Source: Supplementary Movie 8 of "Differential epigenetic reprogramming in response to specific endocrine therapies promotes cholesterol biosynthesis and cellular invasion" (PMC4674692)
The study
The authors compare human ERα-positive breast cancer cells (MCF7) with lines derived from them by long exposure to different endocrine treatments. They test the cells' gene regulation, their metabolism and their behaviour in a 3D matrix. LTED cells are MCF7 cells kept long term without oestrogen, a model of resistance to aromatase inhibitors.

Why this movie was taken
It belongs to a set of four LTED movies (mock, ethanol, lovastatin, terbinafine). Here the cells are treated with terbinafine, an inhibitor of SQLE, an enzyme of cholesterol biosynthesis. Cells were left in hanging drops (about 5,000 cells each) for 5 days to form an organoid, which was then embedded in Matrigel with drug in the medium. Single panel, greyscale transmitted-light view, no fluorescent marker mentioned. Dose, frame interval, total duration and scale are not given for this movie; the related measurement compares organoid area on day 2 with day 0.

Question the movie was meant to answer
How do the organoid and the cells at its edge behave in Matrigel over time under terbinafine?

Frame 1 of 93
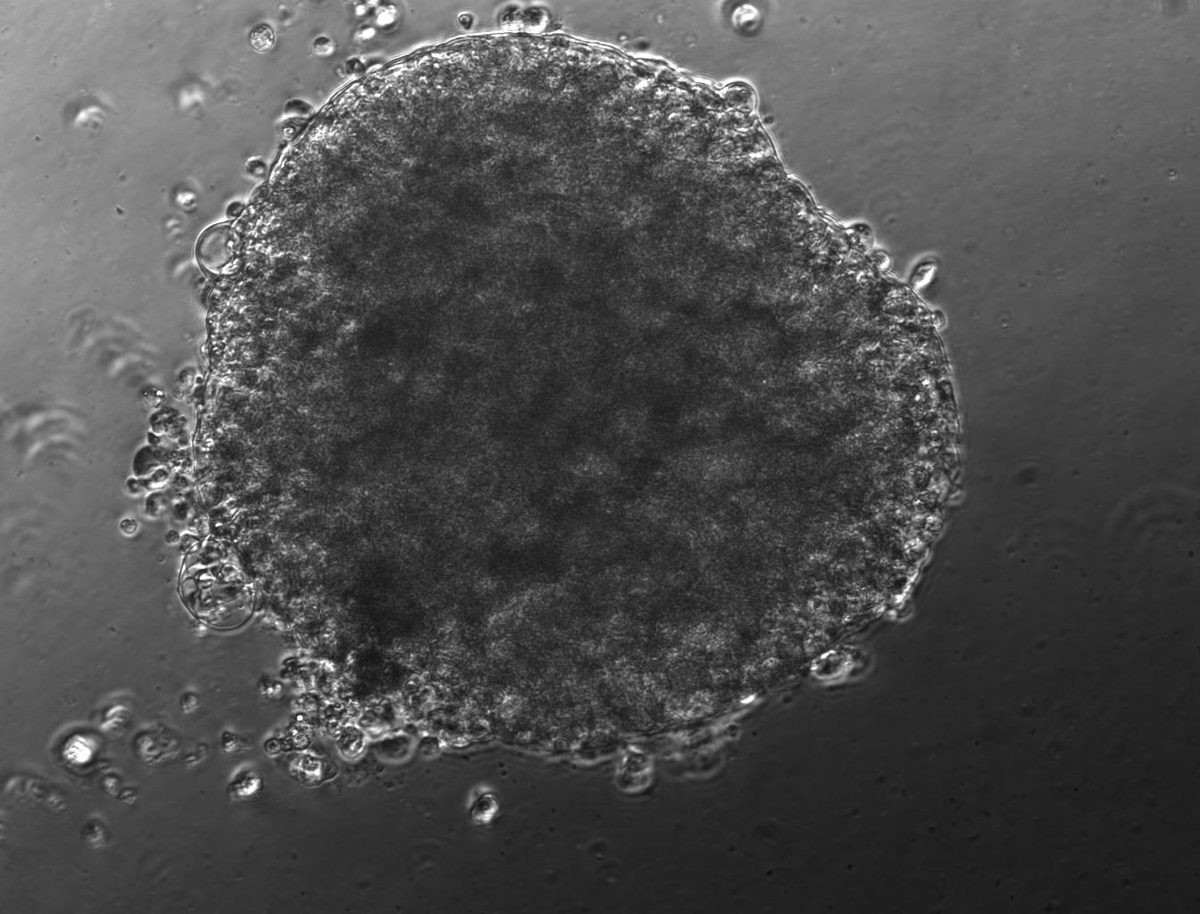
The organoid is a cohesive mass of ERα-positive epithelial cells that gathered in a hanging drop and now sits in Matrigel, a laminin- and collagen IV-rich matrix. MCF7-type cells normally hold together through E-cadherin junctions, while cells at the surface can grip matrix through integrins. To spread, they must pull on the matrix, extend protrusions and loosen or carry along their neighbours. Terbinafine blocks SQLE, so squalene is not converted toward sterols. Unlike a statin, it acts below the branch that supplies prenyl groups to Rho-family GTPases, so it tests the need for sterol products more selectively. Those could include membrane cholesterol or oxysterols such as 27-hydroxycholesterol, known from other work to activate ERα without oestrogen.

At the start, the organoid is compact and not visibly invading: its surface cells form a mostly smooth, continuous border, and no strands or long protrusions enter the gel. Rounded cells and fragments cluster along one flank and lie free nearby, probably poorly incorporated, shed or dying cells. Clear, swollen blisters at that flank could be damaged cells or fluid-filled vesicles. The dark core mainly reflects thickness and scattering, so it cannot show whether inner cells are dead. One frame cannot reveal a drug effect.

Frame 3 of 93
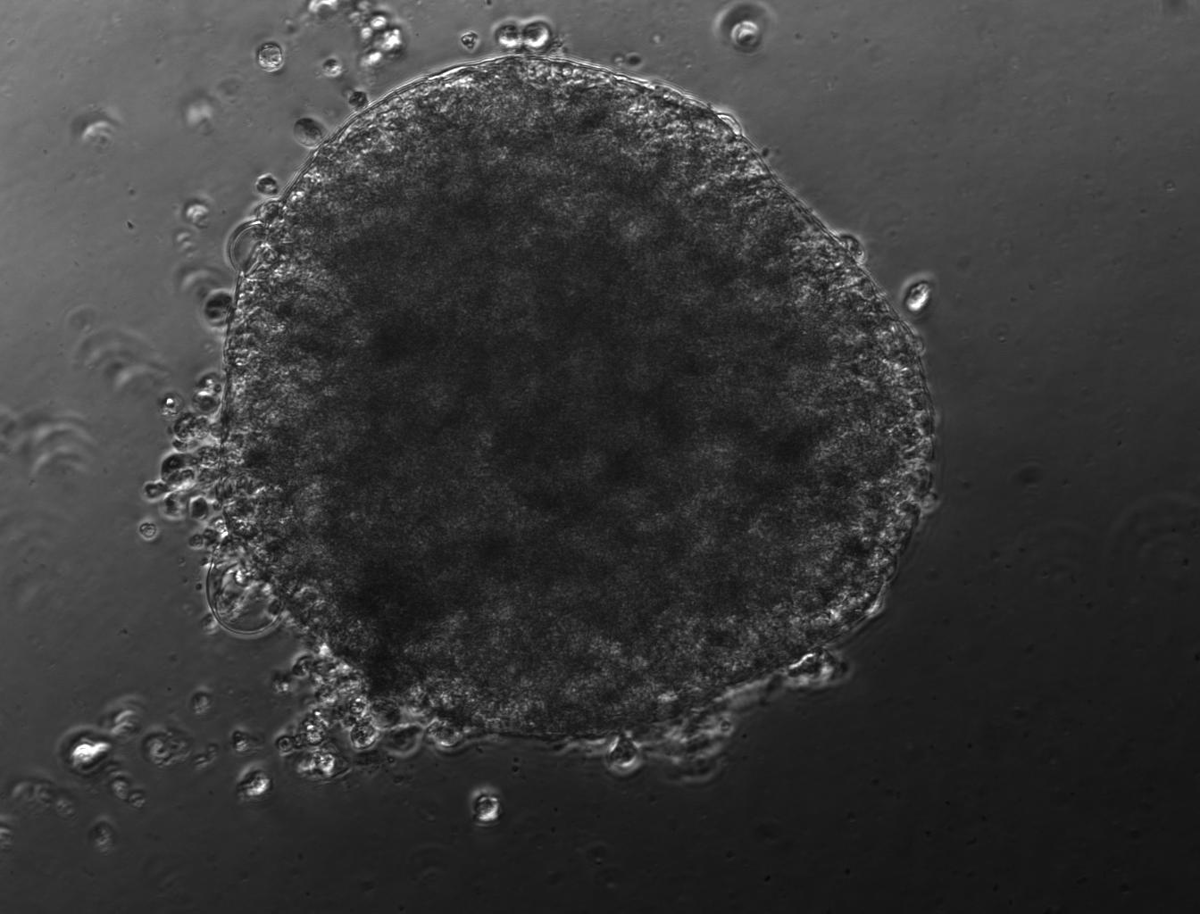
The organoid is compacting. Its border has drawn inward on all sides over both steps, cutting its projected area by roughly a tenth or slightly more, while the rim has become smoother and tauter. The shallow dent on one shoulder straightened, surface knobs there flattened into the outline, and a clear blister on the opposite flank became partly tucked behind the edge. Actomyosin tension carried between surface cells by E-cadherin junctions probably drives this, as in other epithelial spheroids. The darker core fits a thicker, rounder mass, though a focus change could contribute.

Several loose cells and specks near the organoid also shift toward it, by less than the rim does, while some more distant ones hardly move. This suggests that surface cells grip and pull the gel, although gel settling could add to it. Some rounded cells are left just outside the retreating rim, supporting poor incorporation. No invasive protrusions appear. Early compaction cannot be credited to terbinafine without the mock movie.

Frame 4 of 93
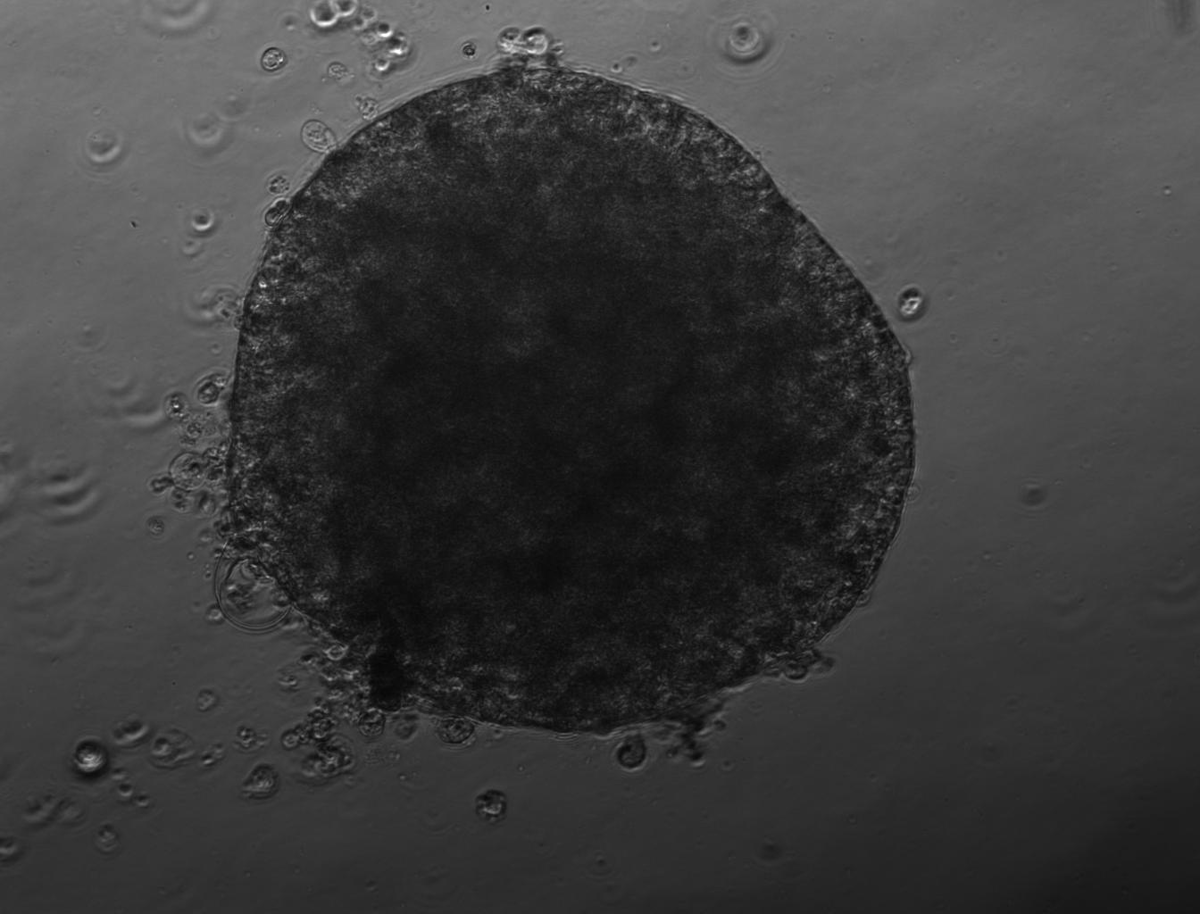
The organoid keeps compacting: its surface has pulled in by a few percent of its diameter, most clearly on the flank with few loose cells, so projected area falls by roughly another 5%. Surface cells there now form a smoother arc, and a rounded knob on the shoulder has gone from the outline. This fits continued actomyosin tension transmitted through cell-cell junctions, with bulging cells probably pulled flush.

A lone cell beside that flank moves inward less than the rim, opening a slightly wider gap, and a rounded cell on the lower edge is similarly left behind. Cells on the opposite side also drift slightly inward, which supports traction on the gel without excluding settling. The large blister persists and travels with the rim; a smaller one higher on that flank is no longer visible, but focus and illumination changed, so collapse is unproven. The darker core is equally uninformative here. No cells invade.

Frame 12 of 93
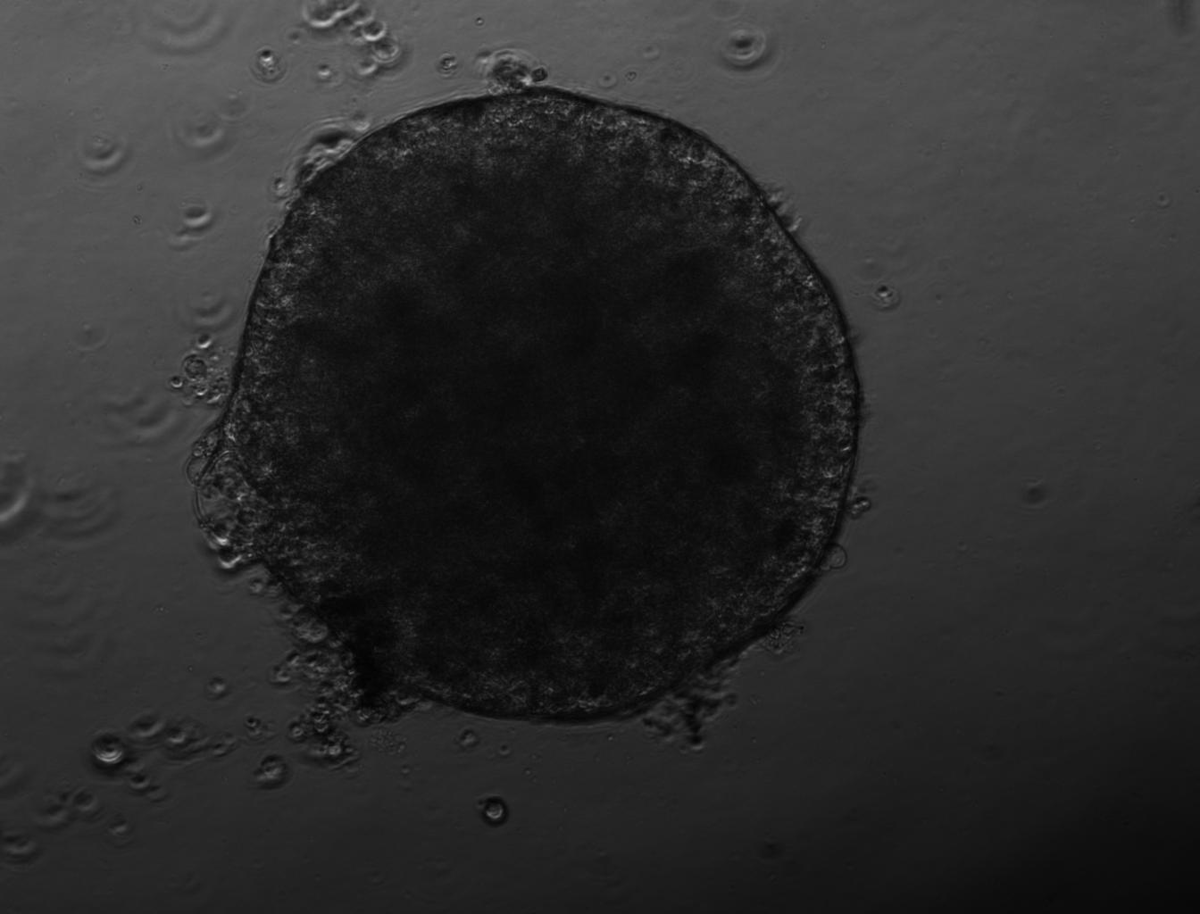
The organoid is still compacting, but more slowly. Its projected area falls by roughly another 12% over eight frames, mostly in the first half, as the shoulder rounds up and the rim becomes smoother. Junctional actomyosin tension is probably nearing balance with the resistance of packed cells and stretched gel. The lone cell beside the receding flank follows by about half the rim's movement, and material farther out in the gel on that side follows less; this gradient favours local pulling on the matrix over uniform settling.

Surface cells on that shoulder and flank now bear fine, short projections, first hinted at midway and clearer by the end. They may be filopodia or small lamellipodia probing the laminin-rich gel through integrins, though blebs or matrix-tethered retraction fibres are possible. No cell bodies or strands have entered the matrix.

On the opposite flank the blisters turn over. The large one present from the start flattens against the rim by about frame 8 and is lost as a separate sac; a second inflates just above it around frames 7 and 8, then subsides within two frames. Only at the end does a new, broad, thin-walled blister begin to bulge between their former sites, while a low one sits on the upper shoulder. Repeated filling and emptying suggests fluid-filled spaces or large blebs, and a drug link remains untested.

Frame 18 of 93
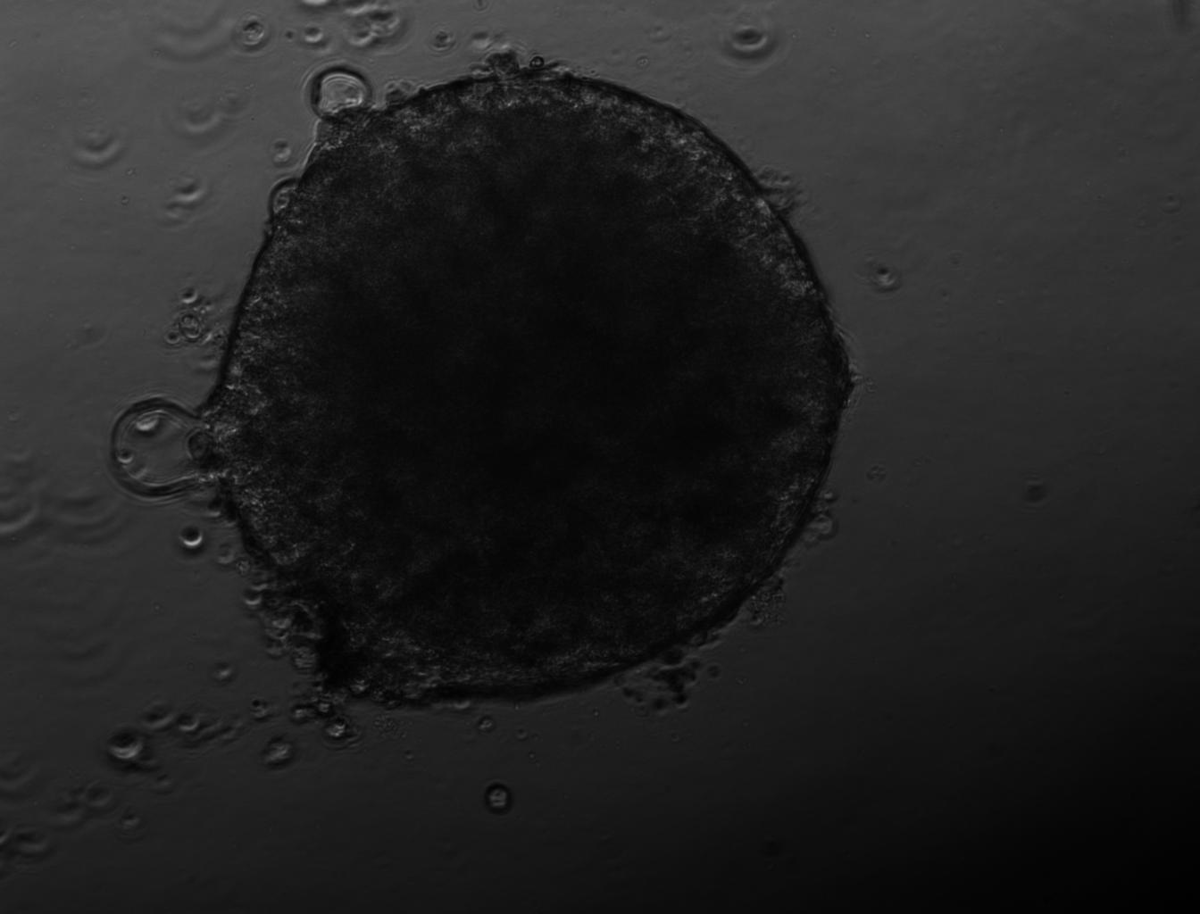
The organoid has nearly stopped compacting: its diameter changes by no more than a couple of percent, so surface tension is probably close to balance with packed cells and strained gel. The whole mass instead shifts slightly toward its upper side, and loose cells above and below shift the same way, so drift of the gel or stage probably explains part of it. Cells below move about twice as far as those above, which leaves room for continued local pulling.

The rim is becoming less smooth. A fine fringe persists on the shoulder, part of the flank draws out into a blunt corner, and the top edge roughens late. This suggests surface cells are starting to pull outward, but none has left as a strand.

On the opposite flank, the broad blister swells steadily into a thin-walled sphere on a narrowed base, holding small refractile bodies. The shoulder blister balloons early, then rounds off, and a smaller one appears between them. At several times the width of a loose cell, the largest is probably a fluid-filled cyst or greatly swollen dying cell. Osmotic fluid entry is plausible; terbinafine's role remains untested.

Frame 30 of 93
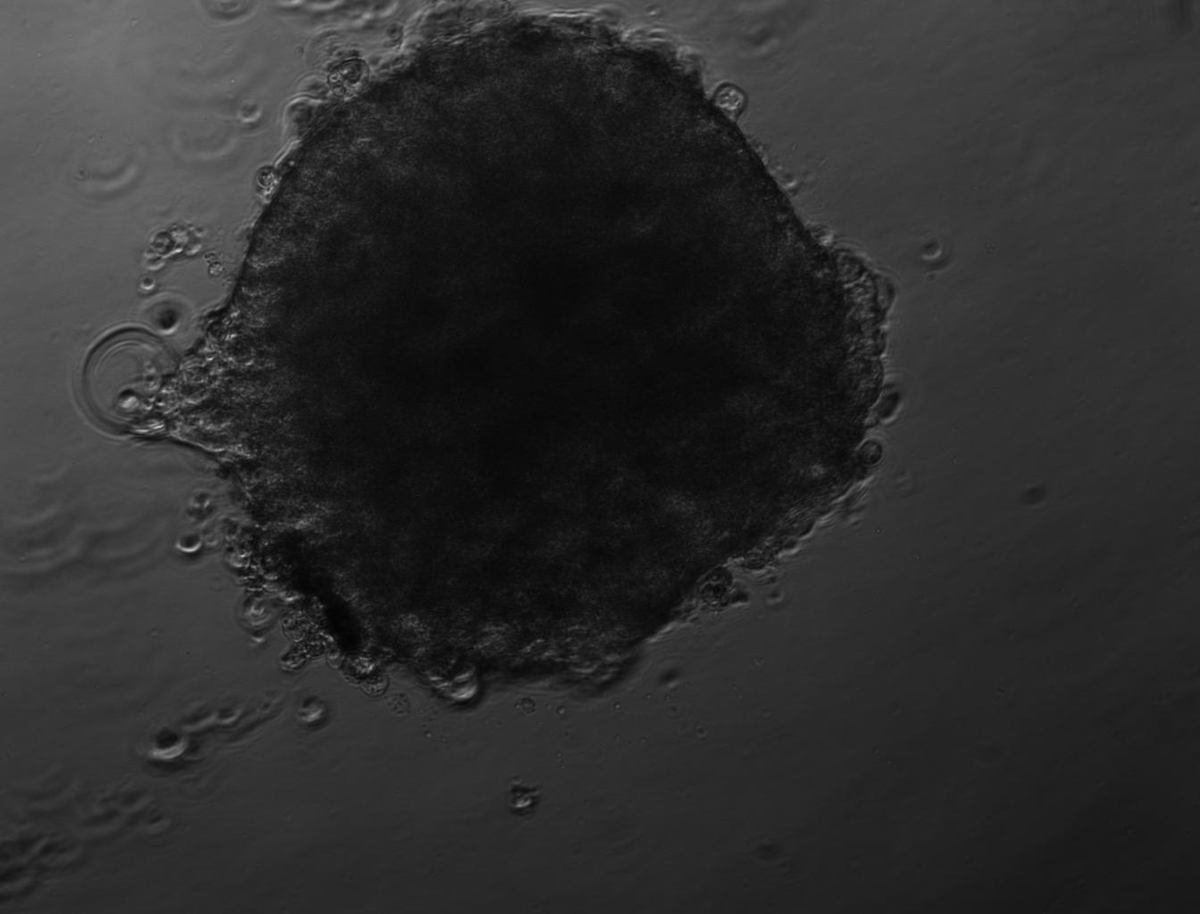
The organoid has switched from compacting to local outward spreading: surface cells are advancing in groups while still attached to the mass. At the blunt corner, a thin fringe becomes a cluster of rounded cells midway, then widens into a lobed shelf; cells also pile outward along the top and lower edges. The flanks between these sites flatten, making the outline angular, probably because junctional tension persists between integrin-anchored sites.

The lone cell outside the corner is displaced outward while material farther out on that side shows little consistent movement, so advancing tissue may push the nearby gel or let it recoil. Loose cells on the lower opposite side still move toward the organoid, implying continued pull there.

The shoulder blister collapses abruptly to a granular remnant, supporting a thin-walled, fluid-filled body. The large blister persists, but cells extend into a cone at its base.

No cell or strand has clearly detached. Spreading can begin under terbinafine; whether the drug slows it needs the controls.

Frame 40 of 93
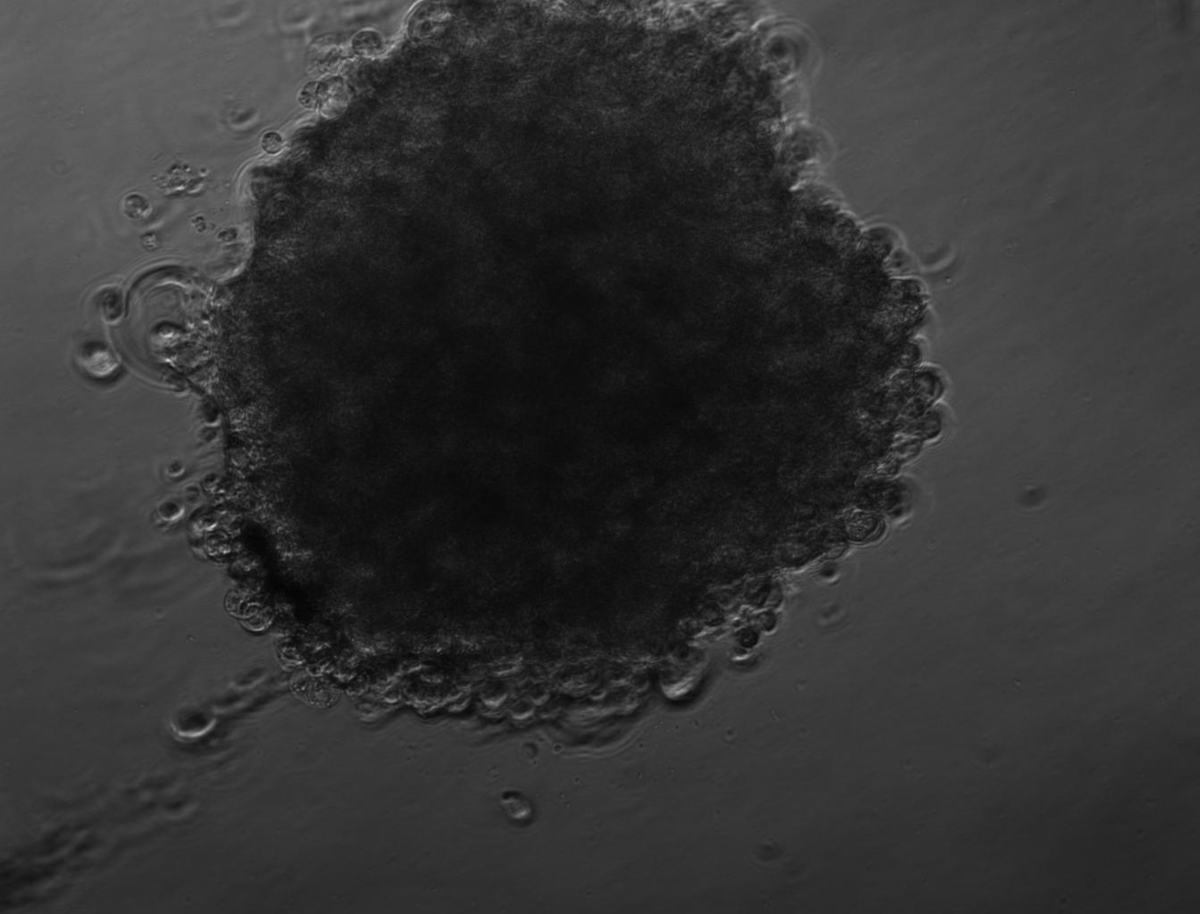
Outward spreading now dominates around most of the organoid. Surface cells advance as a broad, attached front, and visible width grows by roughly a tenth; total area is undercounted because the top has left the field. The blunt corner pushes out further and breaks into rounded, individually visible cells, and a cobbled belt of cells forms along the lower edge. These blunt lobes, without long leading strands, suggest collective movement with cortical tension relaxing locally. Division and flattening of the mass could also contribute.

The taut flank above the corner roughens, and a second lobe grows beyond it, leaving a notch between two advancing groups. Straight-edge tension there was therefore temporary.

On the opposite side, the cone shortens early and the large blister is drawn back toward the rim, so that cone was probably a tethered extension, not sustained invasion. Two rounded bodies end up on the blister's outer side; their origin is uncertain. Loose cells below this flank still move inward, so the organoid probably pulls the matrix while expanding. Terbinafine at this dose does not prevent spreading.

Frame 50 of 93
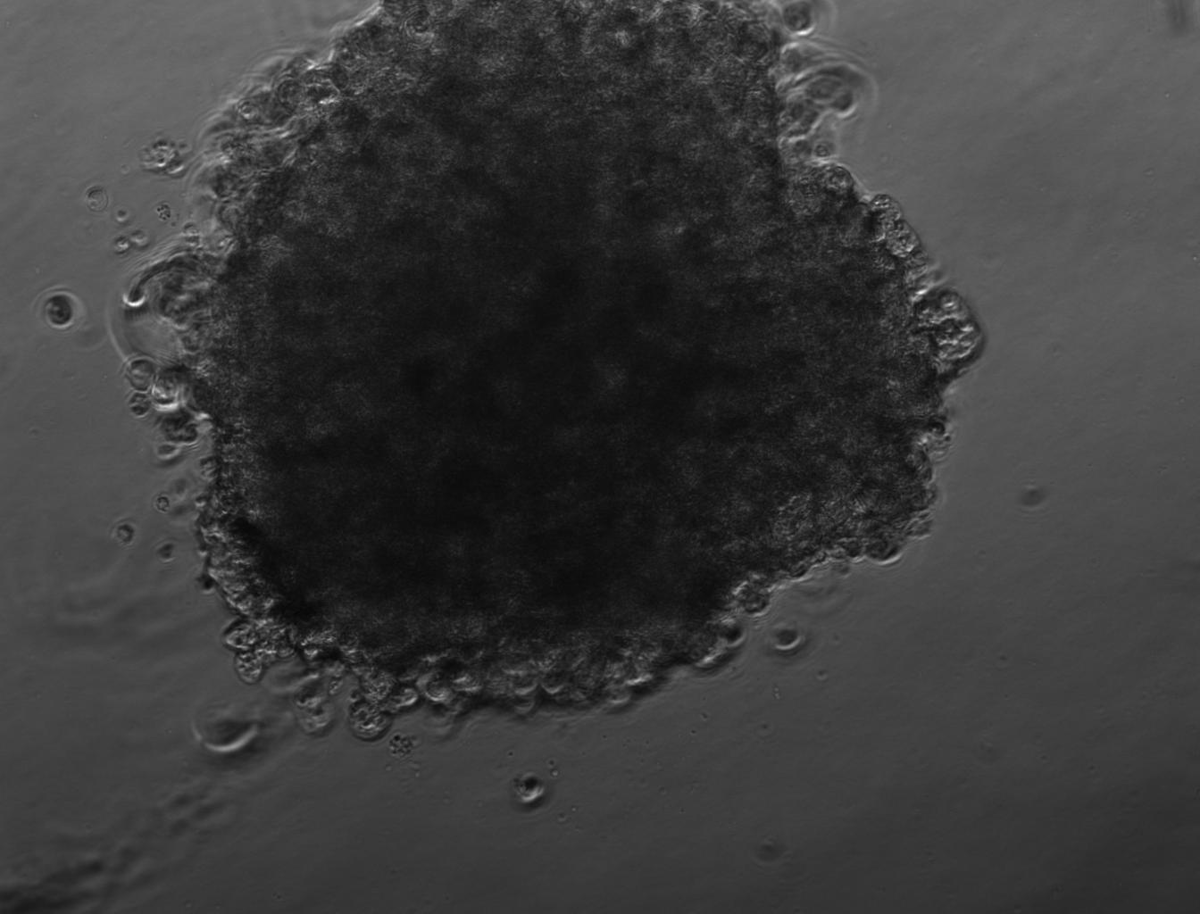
The organoid keeps spreading as a cohesive front, but its leading edge is being reorganised. At the corner, separate cells and small lobes gather into one multicellular bud, pointed midway, then blunter and more compact. The rim just below becomes more even while the lower side of the corner advances, so the bud is not escaping as a strand. Adhesion and cortical tension probably pull its cells together while matrix-gripping neighbours catch up.

The opposite upper flank, previously fairly smooth, now spreads a broad cobbled layer, mainly in the second half. Loose cells outside it shift outward, suggesting local pushing or gel recoil. A cell just below the organoid still creeps inward, but most material beyond the lower opposite flank now slides sideways past the mass, so simple pull toward the organoid no longer describes the gel there.

One rounded body separates from the blister region and another now lies just off the lower edge; isolated and round, they look shed rather than invasive. A thin-walled bulge below the lower rim enlarges, then disappears late, probably by collapse. Under terbinafine, spreading and cell shedding coexist; attributing either to the drug needs the controls.

